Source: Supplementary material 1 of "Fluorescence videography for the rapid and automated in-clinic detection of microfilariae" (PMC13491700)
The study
The authors develop a test for Dirofilaria immitis (heartworm) microfilariae in dog blood, using an automated fluorescence imaging device, and compare it with manual wet mounts.

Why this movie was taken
It illustrates the video the device records. In the test, 1 mL of blood is mixed with water, drawn through a 5 µm woven stainless-steel mesh (10 mm across), washed and covered with sodium fluorescein, a green fluorescent dye in the liquid that provides illumination; it is not described as a specific worm label. The large central panel is the entire mesh surface after difference processing: only pixels that differ significantly between adjacent frames are highlighted, here in green on black. The four small grey side panels are unprocessed close-ups of individual microfilariae on the mesh weave. Microfilariae are about 6 µm wide. Test videos are 15 frames at 3 frames/s; how this file's longer frame count relates to that is not stated. The dilution used, scale bar and clock are not given.

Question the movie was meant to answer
What can be seen of the microfilariae on the mesh, in the raw close-ups and in the difference-processed view, and what do they do over time?

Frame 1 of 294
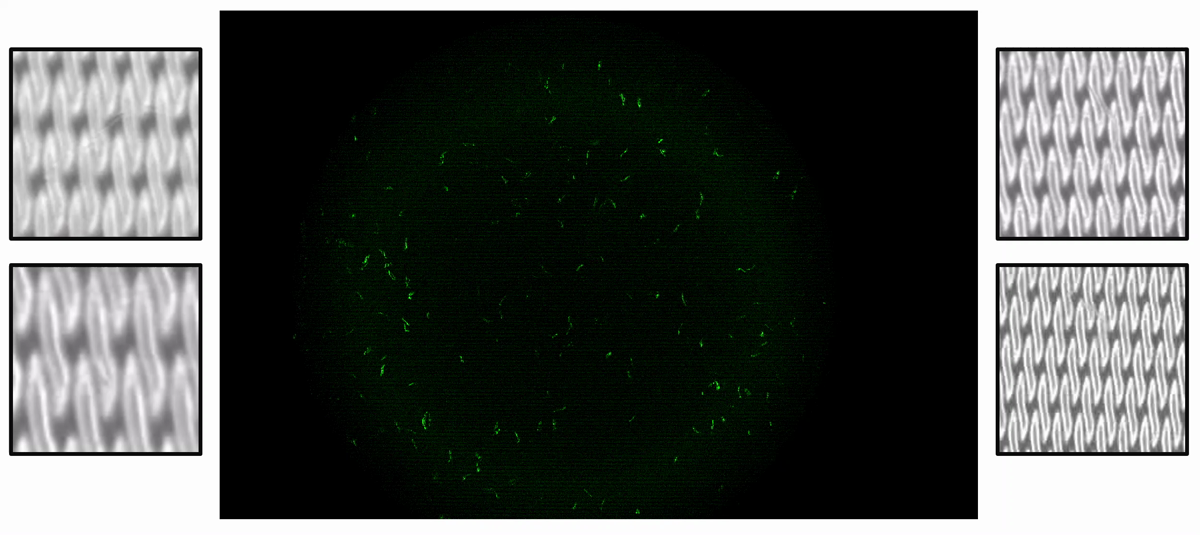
The organisms here are Dirofilaria immitis microfilariae, the larvae that adult female heartworms release into a dog's blood, where they circulate until a mosquito takes them up. From other work, each is an unsheathed thread roughly 300 µm long that does not feed or grow in the dog. It bends by contracting longitudinal body-wall muscle on one side and then the other against its pressurised body. The water probably bursts the red cells, letting their contents drain through the 5 µm mesh while the 6 µm-wide worms are held back. The test uses the worms' own movement to tell them apart from the weave and from inert residue.

Many microfilariae are already alive and bending across the mesh: the difference view, which reports change between adjacent frames, shows scores of separate short arcs, commas and paired spots. These marks are the parts of bodies that shifted, so broken marks probably belong to worms whose middle stayed still or lay hidden among the wires, and a motionless worm would be missing. A mark is therefore not a whole-body outline or strictly one worm. In the unprocessed close-ups the worms nearly vanish against the wires; the clearest is a thin oblique line crossing the weave in the upper left panel. Whether they travel or thrash in place needs later frames.

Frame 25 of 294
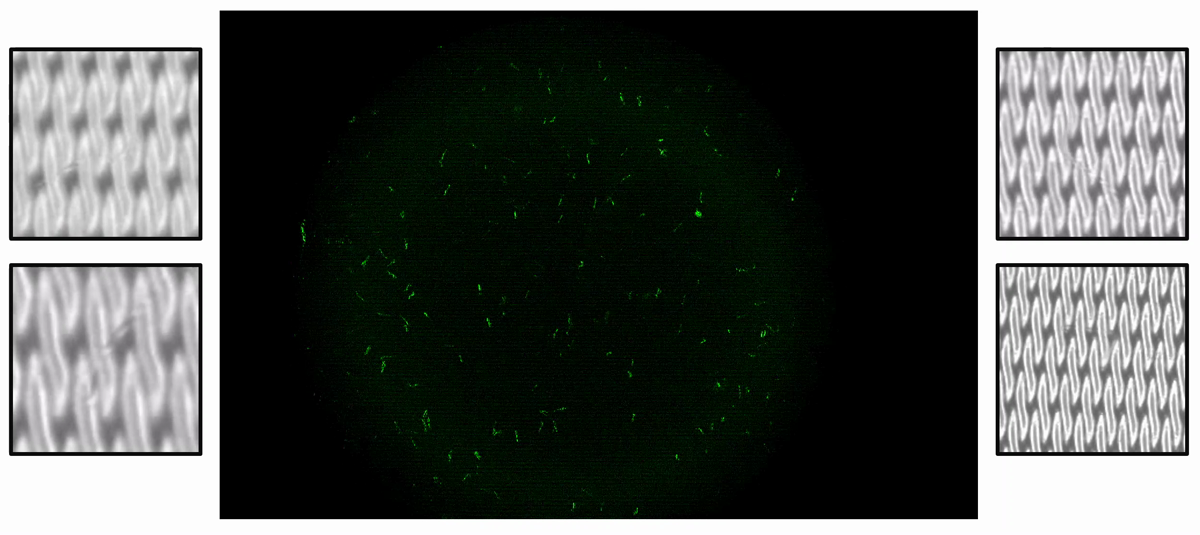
The microfilariae keep bending vigorously but mostly stay where they are. Across the mesh, many marks recur in the same neighbourhoods from frame 1 to frame 25 while their arcs, pairs and brightness change, as expected if each worm alternates muscle contraction between its two sides without gaining ground. In wet mounts from other work, D. immitis microfilariae likewise tend to thrash in place; here the wires may also snag them.

In place does not mean fixed. In the lower right close-up, one faint worm curls and shifts about a third of its body length toward the next row of gaps while the weave stays still. The upper left worm cannot be followed so simply: its visible piece lies at an upper row of gaps until frame 14 and at a lower row from frame 15, but the lower left and upper right close-ups jump at the same moment and the picture breaks into blocks. That is a cut in the footage, not a worm sliding between rows. After it, the lower left worm lays a dark oblique segment over a gap by frame 25.

Activity along the left mesh rim appears by frame 3 and fades briefly at 21. At frame 8 it runs roughly 0.7 mm along the rim, more than twice one worm's length, so it may be several worms or movement of the rim. The whole-mesh glow flickers without matching worm movement, so faint marks cannot measure vigour.

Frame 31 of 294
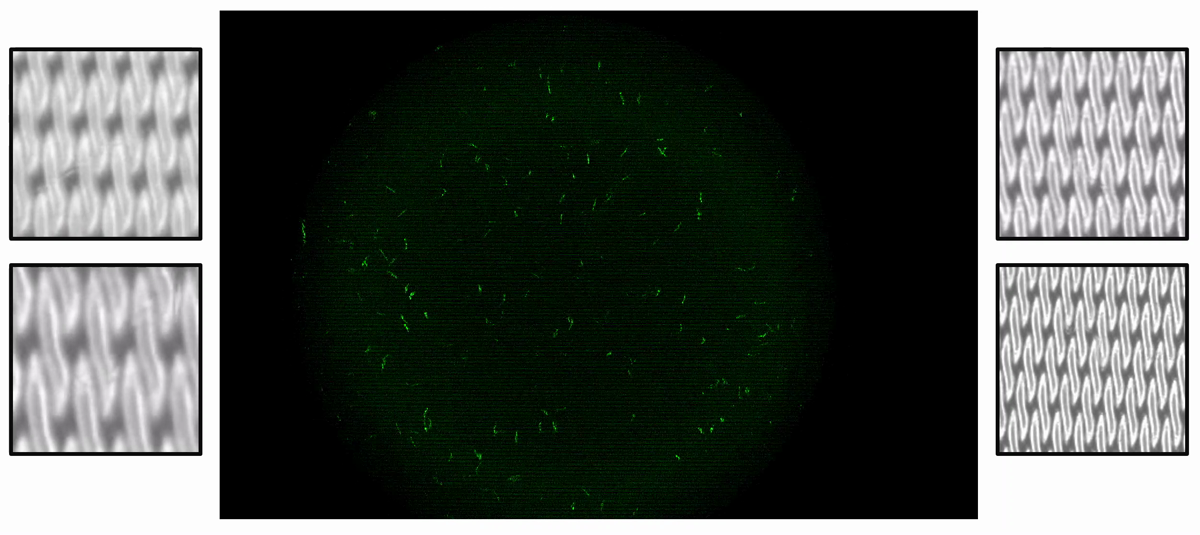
The microfilariae go on thrashing without gaining ground, but each worm's movement is uneven. Right of centre in the upper mesh, a round bright mark at frame 25 almost disappears at 26–27 and returns smaller by 28, while the elongated mark just above it persists throughout. A tightly flexing stretch of body probably paused or slipped behind a wire. The two marks together span nearly 0.5 mm, longer than one roughly 300 µm worm, so the elongated neighbour is probably a second animal.

The mark along the left mesh rim also fades at frames 26–27 and returns at 28, although the background glow stays high, so it does not simply follow the glow.

The lower left worm holds its dark oblique segment over a gap through frame 28 and withdraws it at 29, leaving only faint traces on the wires, while the upper left worm stays beside the lower row of gaps. The bending thus shifts what the weave exposes even when the animal stays put. The marks look almost unchanged across frames 28–30, probably repeated images rather than worms resting together.

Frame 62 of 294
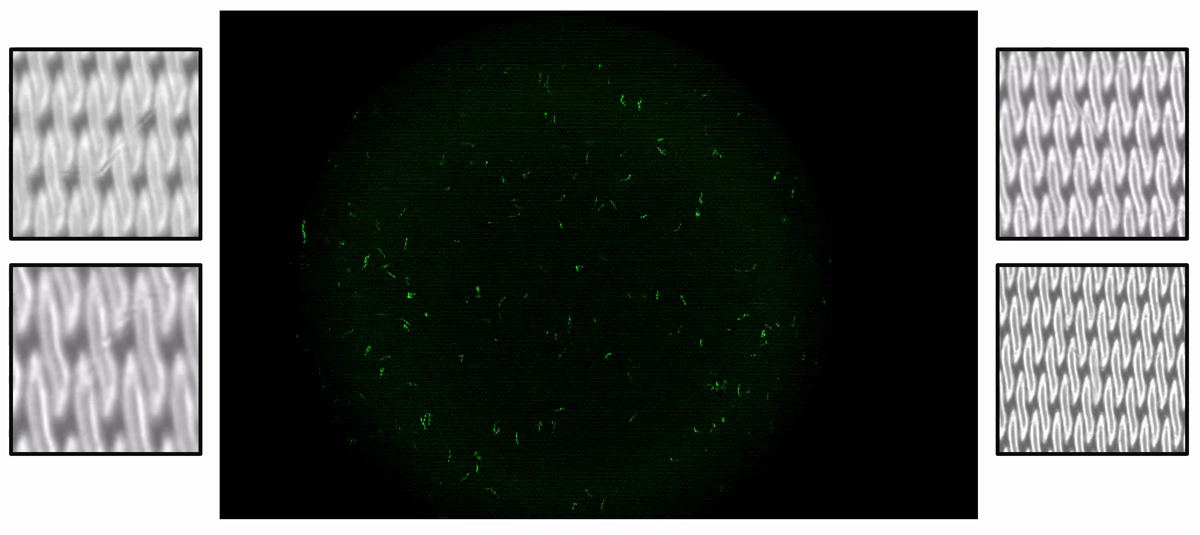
The microfilariae keep bending vigorously in place, with no sign of moving off together. In the lower mesh, a cluster of short paired marks stays in one neighbourhood from frame 31 to frame 62 while its pieces brighten, fade and rearrange. Between frames 52 and 53, marks all over the mesh change shape at once, far more than at any other step; that is probably a cut, not a shared burst of activity. The mark along the left mesh rim is irregular: weak at 36–39, broad and doubled at 40, absent at 43–45, strong at 46–55 and weak again at 56–57. At its longest it exceeds one worm, so it remains unclear what moves there.

The upper left close-up now shows one body as a continuous curve from the lower row of gaps up to the upper row around frame 45, and again as oblique stretches at 61–62. One worm therefore spans both rows, and the wires hide different parts of it at different moments. The lower left worm again lays an oblique segment over a gap around frames 51–57, then shows a paler one by 62, so its earlier withdrawal was temporary.

The lower right worm behaves differently: it bends and curls while shifting steadily down the weave, crossing into the third row by frame 43. Probably wires restrain parts of some bodies, while this one is free enough to slide.

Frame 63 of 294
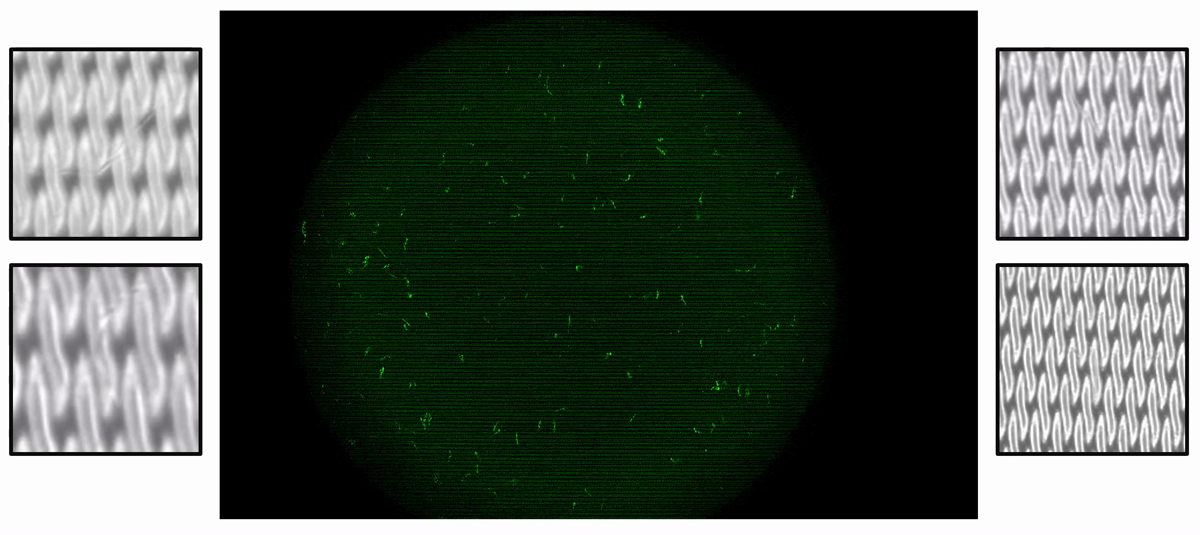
The microfilariae are still bending in place, and one frame step is enough for individual bodies to change posture but not position. In the lower mesh, a beaded upright mark becomes one thin stroke, and faint slanting traces below and right of it become a compact bright mark, while their neighbours keep their places. Right of centre in the upper mesh, a bright compact spot nearly vanishes while the elongated mark just above it persists. The spot's worm probably slowed or slipped behind a wire; since the pair is longer than one worm, the mark that keeps moving is probably a neighbour.

The glow that rises along the weave's rows across the whole mesh is not a burst of worm activity; probably the mesh shifted slightly or the illumination changed. Faint marks are harder to see against it, so their loss does not show that worms stopped.

In the close-ups, the upper left worm's exposed segments barely change, but the lower left worm flexes from an oblique line across the gap into a bow above it, so its dark stretch leaves the gap in the same step.

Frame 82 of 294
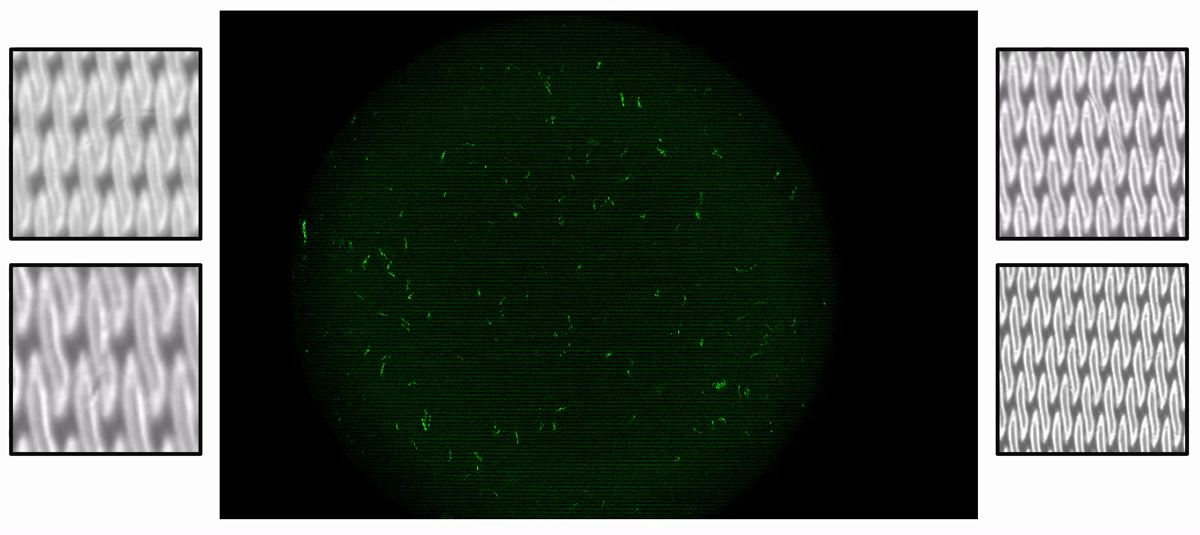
The microfilariae continue to bend in place, and individual worms rise and fall in activity independently. Near the mesh centre, one body opens a tight bend: its compact hooked mark, bright through frame 67, becomes a slanting stroke by 68–70, which fades to a small trace under the glow by 81–82. Left of centre, another mark strengthens from about frame 73 and is bright by 81. The first worm probably uncurled a stretch of body, while the second freed or bent a different stretch. Neither mark travels across the mesh.

From frame 73 the whole-mesh view runs through the same postures as from frame 1, so the footage repeats about every 72 frames and this strengthening has been seen before.

The background glow is low at frames 71–76, yet most marks stay distinct, supporting body movement as their source. The left-rim mark is strongest at 71–72, vanishes at 73 and is strong again by 77, so it tracks neither the glow nor its neighbours.

The upper left worm loses its long oblique stretch at frame 65, then exposes dark pieces beside the upper row of gaps from about 76. The lower left worm's visible traces shift to lower wires, probably as different body stretches swing into view. The lower right worm keeps sliding, from its third row of gaps toward the fourth.

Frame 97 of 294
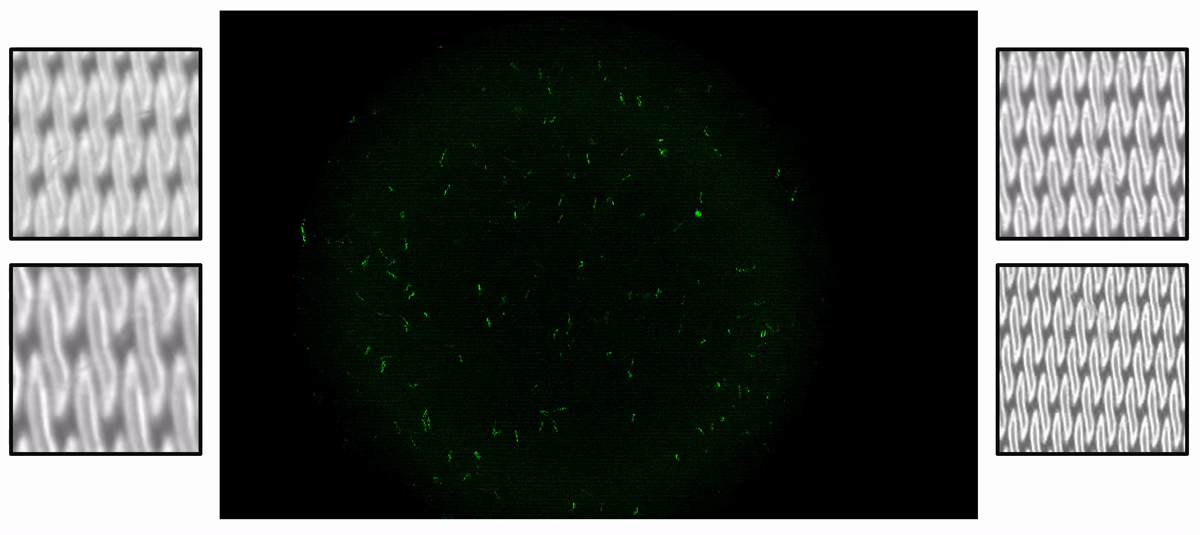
The microfilariae keep thrashing in place, and one body stretch can flare and fade within a few images. Right of centre in the upper mesh, the round mark below its elongated neighbour is weak at frame 88, bright at 91, dim at 93 and brightest and roundest at 95–97. That stretch of body probably coils tightly in jerks, or swings in and out from behind a wire. In the lower right, a bright cluster holds until about frame 87, then shrinks to faint pieces by 97, so vigour varies independently among worms. All this also ran at frames 15–25, so it is the same movement shown again.

The left-rim mark stays distinct while the background glow is low at 83–87 and 95–97, which argues against glow as its cause, but its length still does not suit a single worm.

The upper left close-up exposes a dark piece at the upper row and fine traces near the lower row by frame 97, stretches of the one body that spans both. In the lower right close-up, the worm has slid across two rows of the weave, about one body length, by frame 91. At 92 it is suddenly back near the top, where that footage restarts. This worm does travel, by crawling or by being carried on slow fluid, while the weave beneath it stays fixed.

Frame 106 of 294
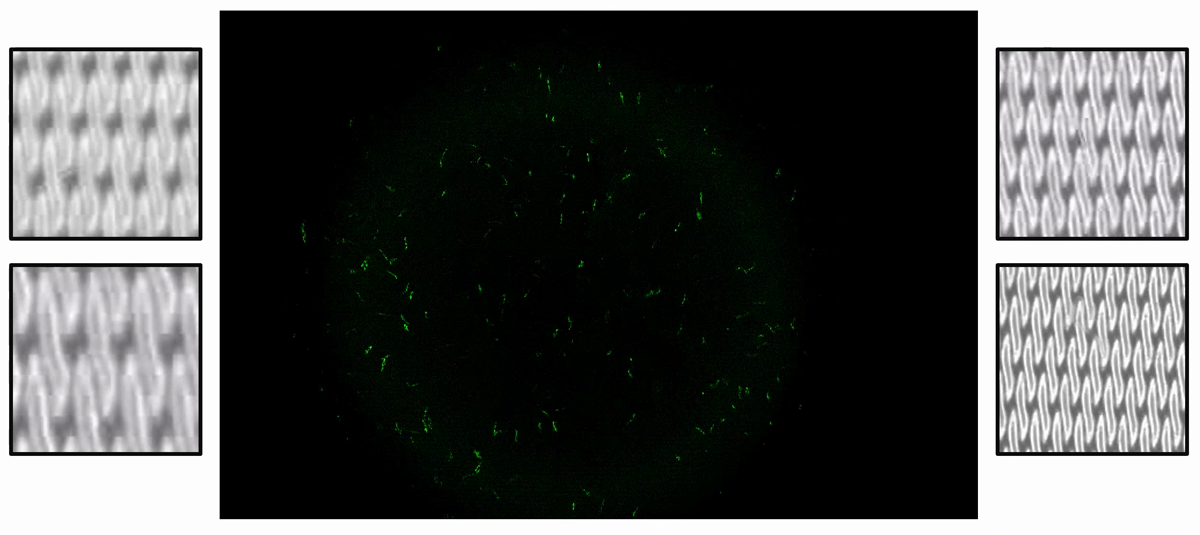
The microfilariae continue to bend in place, and the worm just right of centre in the upper mesh goes from a tight, fast flexure to a more extended one. Its bright, round mark at frame 97 collapses to a faint trace at 98–99, returns as small paired pieces by 103, then becomes a larger upright stroke below its elongated neighbour at 106. That fits a coiled stretch of body pausing or slipping behind a wire, then swinging over more of its length. The same sequence ran at frames 25–33. Below and right of the centre, a small mark at frame 103 spreads into a horizontal row of pieces by 106, as if more of that body had joined the bend.

In the upper left close-up, the dark piece leaves the upper row just as an oblique piece appears beside the lower row at frame 104. All three close-ups that jumped at frame 15 jump again here to the same images, with the same blocky damage, so this is the footage restarting after 89 frames, not a body flexing between rows. The dark segment that appears in the upper right close-up belongs to the same restart.

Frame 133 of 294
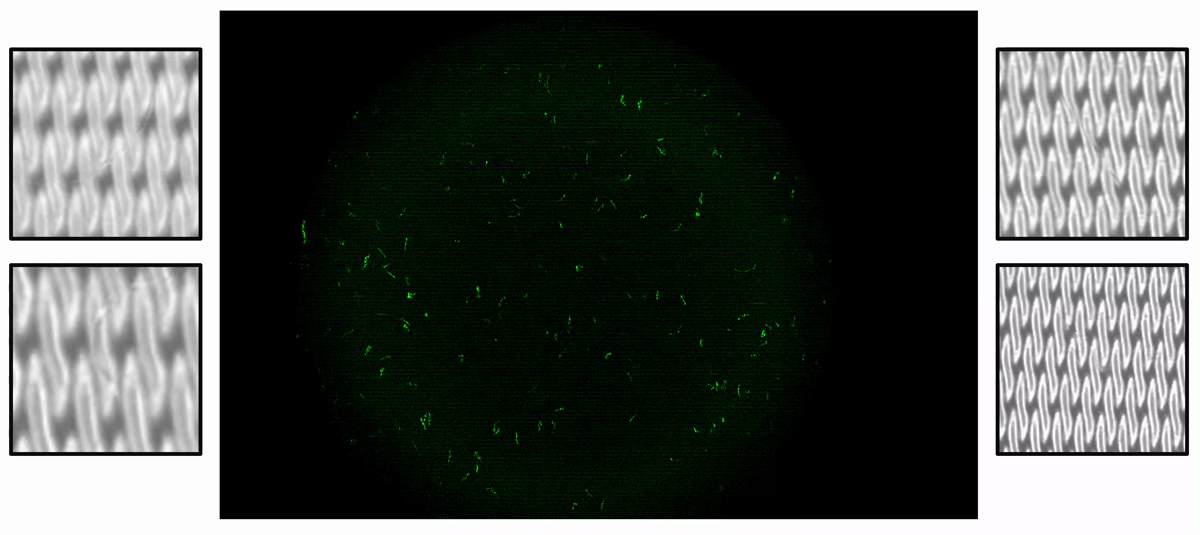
The microfilariae keep bending in place, each alternating between tighter and more extended postures. Just right of centre in the upper mesh, the upright stroke seen at frame 106 fades at 108, is bright again from 110, and is a compact, round spot by frame 133, with its elongated neighbour still above it. That suggests repeated flexing of one restrained body stretch rather than a lasting relaxation.

Marks across the mesh change shape together at frame 125 as they did at 53, because the whole-mesh footage starts again there. Two neighbouring marks near the upper mesh edge brighten at that same step, so their gain is not a burst of bending. Within the 72 frames of each run, most marks end within about half a worm's length of where they began, so these worms make little net progress.

A broader, speckled patch in the upper mesh, prominent at frame 111, varies and is gone by 133. It could be a tightly coiled worm or drifting residue, so not every mark need be a worm.

The lower left worm exposes dark oblique stretches over the gap around frames 111–115, then paler ones over the wires by 133. The upper right worm's dark segment gives way to pale oblique traces, as its body straightens and curves across the weave. Background glow rises slightly, without a matching increase in worm movement.

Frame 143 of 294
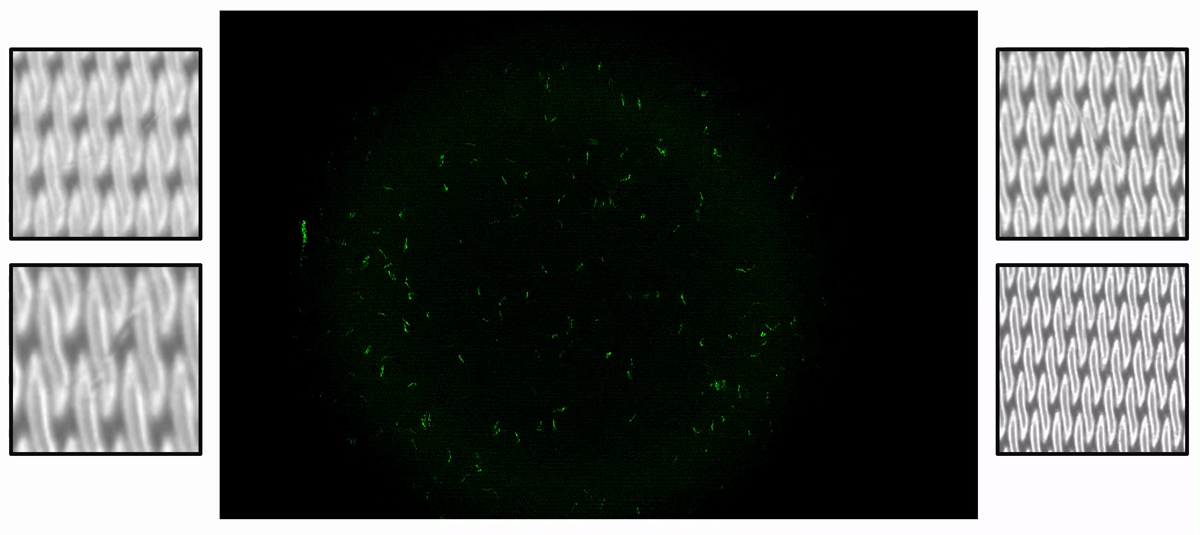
The microfilariae keep flexing in place, and single worms pass between tight and extended movement within a few frames. Near the mesh centre, a mark that stays compact through frame 140 opens into a slanting stroke by 141 and is slimmer at 143, probably as a curled stretch of body straightened. Right of centre in the upper mesh, the round spot below the elongated mark is lost by 135, returns at 141 and weakens again by 143. Its neighbour persists, so that stretch appears to move in short bouts. Both changes ran at 63–71 and are the same footage again.

The left-rim mark is strong from frame 138 and longest and brightest at 143 while the background glow falls. It then runs about 0.7 mm along the rim, too long for one worm, so rim movement or several worms remain likelier than a single bend.

The lower left worm lays a dark oblique stretch over the gap again by frame 140 and keeps it there to 143, with paler traces on the wires below. This repeats the exposure at 51–54 and is not an independent swing.

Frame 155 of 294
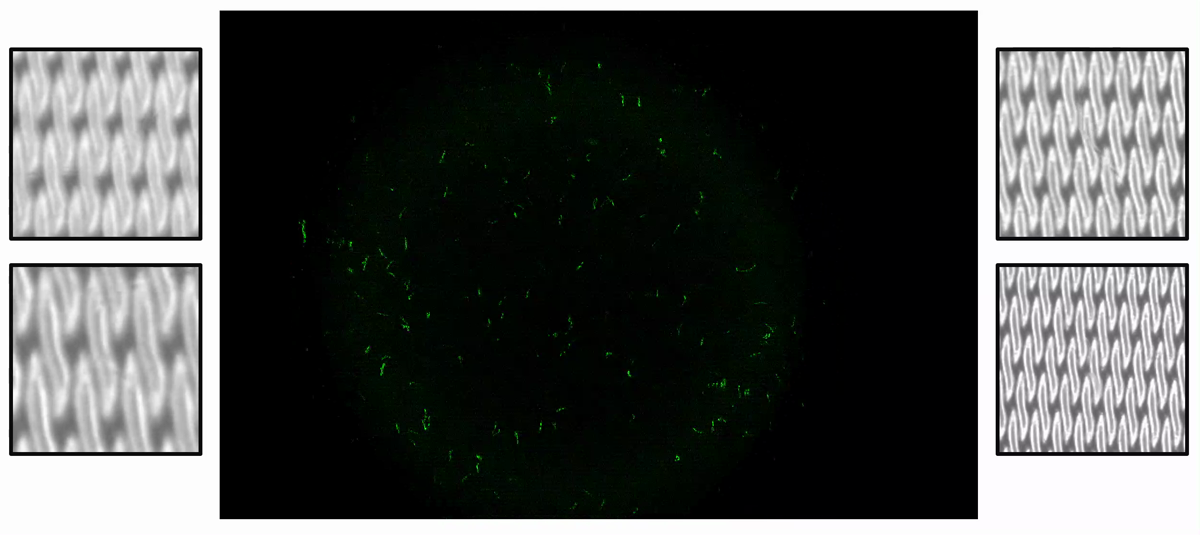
The microfilariae keep bending in place, and stretches of body slip out of view while the animals stay put. The lower left worm withdraws its dark oblique stretch from the gap after about frame 147. It shows mainly paler traces over the wires by 149–153, then almost nothing by 155. The upper left worm exposes oblique stretches beside the lower row at 147–153, with fine pieces at the upper row, and these too are nearly gone at 155. Both bodies probably swung behind wires or out of focus, since nothing shows these two crawling away.

The lower right worm, by contrast, does shift: it bends and straightens while moving about a fifth of a body length farther down the weave.

Below and right of the mesh centre, another worm goes from faint paired pieces to a bright upright stroke by 155, a stronger flexure first seen at 11.

The left-rim mark vanishes at 145, is weak at 147–150, and is strong from 151 while the glow is high and at 155 after it falls. It is not set by the glow alone, but whether worms or the rim move there stays open.

